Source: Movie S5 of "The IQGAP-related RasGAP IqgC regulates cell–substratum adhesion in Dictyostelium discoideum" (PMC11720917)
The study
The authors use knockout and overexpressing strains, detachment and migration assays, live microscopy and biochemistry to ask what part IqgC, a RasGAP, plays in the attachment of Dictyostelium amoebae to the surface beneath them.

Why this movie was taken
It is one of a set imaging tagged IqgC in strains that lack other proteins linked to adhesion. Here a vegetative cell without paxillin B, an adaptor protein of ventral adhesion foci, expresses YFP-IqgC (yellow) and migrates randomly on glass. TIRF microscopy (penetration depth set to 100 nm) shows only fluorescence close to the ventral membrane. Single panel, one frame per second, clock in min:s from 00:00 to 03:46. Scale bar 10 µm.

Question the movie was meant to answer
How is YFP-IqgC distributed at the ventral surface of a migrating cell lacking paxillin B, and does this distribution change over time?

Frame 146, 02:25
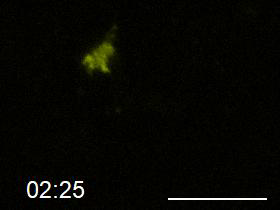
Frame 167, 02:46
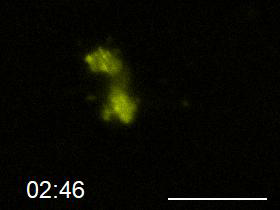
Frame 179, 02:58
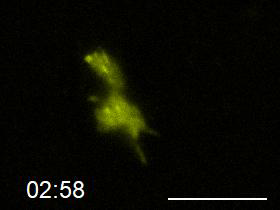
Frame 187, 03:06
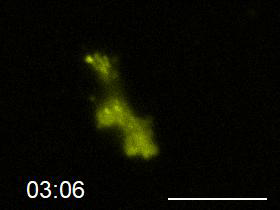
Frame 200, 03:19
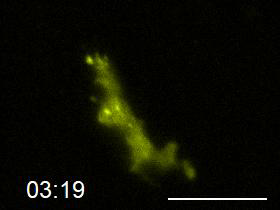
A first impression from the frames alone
YFP-IqgC puncta build at the sites where the pseudopod first touched the glass. Seen: a faint spot at 02:21-02:25 brightens by 02:28, gains neighbours by 02:34, and is engulfed by a broad contact by 02:46. Two puncta distinct from about 02:56 sit at, or within a few tenths of a micrometre of, two of those touches and stay nearly fixed on the glass while the front moves on. Earlier arm-side patches that lifted off gained no strong puncta. Inference: the first landing site may nucleate a lasting cluster instead of clusters condensing at random under spread membrane. The rival is that a substrate feature or local membrane shape makes apposition tightest there.

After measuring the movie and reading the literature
Two first touches became a foothold's brightest spots
In one landing by one crawling amoeba, two of the four small spots where a new foot first touched the glass stayed in place and became that foot's two strongest adhesion-like spots, a link that recurred in one wild-type movie but not clearly in movies of other mutants.

A new foothold of this Dictyostelium cell begins as isolated YFP-IqgC spots on the glass: one from frame 142, a second from 146, two more by 154, then a broad contact by about 166. In this one landing, two of the four touches persist through engulfment to beyond frame 200 and are the two strongest puncta of the foothold, 0.06-0.24 µm from where they landed. Random pairs of points do this in at most 0.025% of draws, but the sites were chosen beforehand, and counted as one event the landing gives p about 0.08. The observation holds, with one correction: the puncta do not emerge at 02:56 but continue the touches.

The tests needed for cause could not be run: a membrane marker, an adhesion marker in this cell, the same glass revisited, many landings. What is seen is persistence in place; that landing nucleates the cluster is untested.

The stated genotype is probably wrong. The 0 and 20 s panels of Fig. 5b, rasG-null, show by eye the same cell as frames ~185 and ~205, though the 40 s panel matched none of the frames viewed. File 7 has the smooth signal that Fig. 7c shows for paxB-null. The puncta are thus most simply ventral adhesion foci, which the paper reports in rasG-null cells as filling slowly.

Several measurements go against a rule. Two touches stayed weak, and other puncta arose with no detected touch. The second punctum kept gaining contrast for about 50 s, which speaks against tight apposition alone, but the first had already levelled off. In the wild-type movie 15 touches had mean rank 0.82 against equally old contact, falling to 0.66 in time bins with looser detection (p 0.053). The probable myoVII-null movie was not significant (6 touches, 0.68, p 0.07), the probable talA-null movie showed no bias (0.34 for 3, 0.52 for 11), and the smooth movie gave one touch. That is one of four other movies, one per strain. A sticky patch of glass or contact age remains possible.

Nearest in print, early filopodial contacts in fibroblasts often direct where later adhesions form, and in Dictyostelium talin A and paxillin B occupy attached filopod tips and stationary foci. The paper shows the foci but, in passages read, does not trace them to landing. What is new is small: direct tracking of two touches into IqgC puncta, and a tendency in one wild-type movie. A modest new case of a known kind.

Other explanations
1. Tighter membrane apposition or local shape, not IqgC recruitment (about 15%). Against: B gains contrast (31 to 79, frames 180-200) while its ring does not brighten (117 to 116). For: A gives no such evidence, and no membrane marker exists.
2. Sticky feature on the glass (about 20%, can coexist). For: fixed position. Dark before contact, but a non-fluorescent defect would be dark too. Untested.
3. Contact age alone (about 25%, can coexist). Age-matched ranks still favour touches in main (0.92, 2 touches, 1 landing) and MOESM3 (0.82, 15 touches), but not in MOESM8 (0.34-0.52).
4. Chance: <=0.025% for the paired position match, but p about 0.08 when the landing is one event, with post-hoc selection.
5. Debris: unlikely; the spot rises from background, gains neighbours and joins the cell.

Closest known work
Nearest: PMC4167701 (opened), fibroblasts: where filopodia first adhere often directs where later adhesions form, and filopodial integrin adhesions are overrun by the lamellipodium. Same sequence; differs in organism, integrin and probe.
PMC9197732 (opened), review: Dictyostelium ventral foci are stationary; talin A is first in nascent foci and at ends of attached filopodia; PaxB follows. Same structures; passages read do not follow a touch into a focus.
PMC11720917 (source, opened): IqgC foci and kinetics.
PMC10983970 (opened) and PMC12340833 (opened): PaxB foci and lifetimes; no landing map in passages read.
PMC12871552 (IqgC review, not opened).
Left as new: only the direct tracking of 2 touches in 1 landing into IqgC puncta, and the tendency in one wild-type movie.

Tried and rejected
Puncta newly appearing at 02:56: rejected, trackable from first touch. A paxB-null cell with foci, contradicting the paper: rejected, the cell looks like Fig. 5b rasG-null and MOESM7 like paxB-null. A rule in all strains: came out against, MOESM8 0.34-0.52 (also 0.36 for 4 touches in the first, not age-matched version), MOESM9 0.68, p 0.07. MOESM7 as negative control: unusable, 1 touch. Pooled touch-level p values in MOESM3 (<0.001) are not relied on, because touches cluster in time; binned values are given.

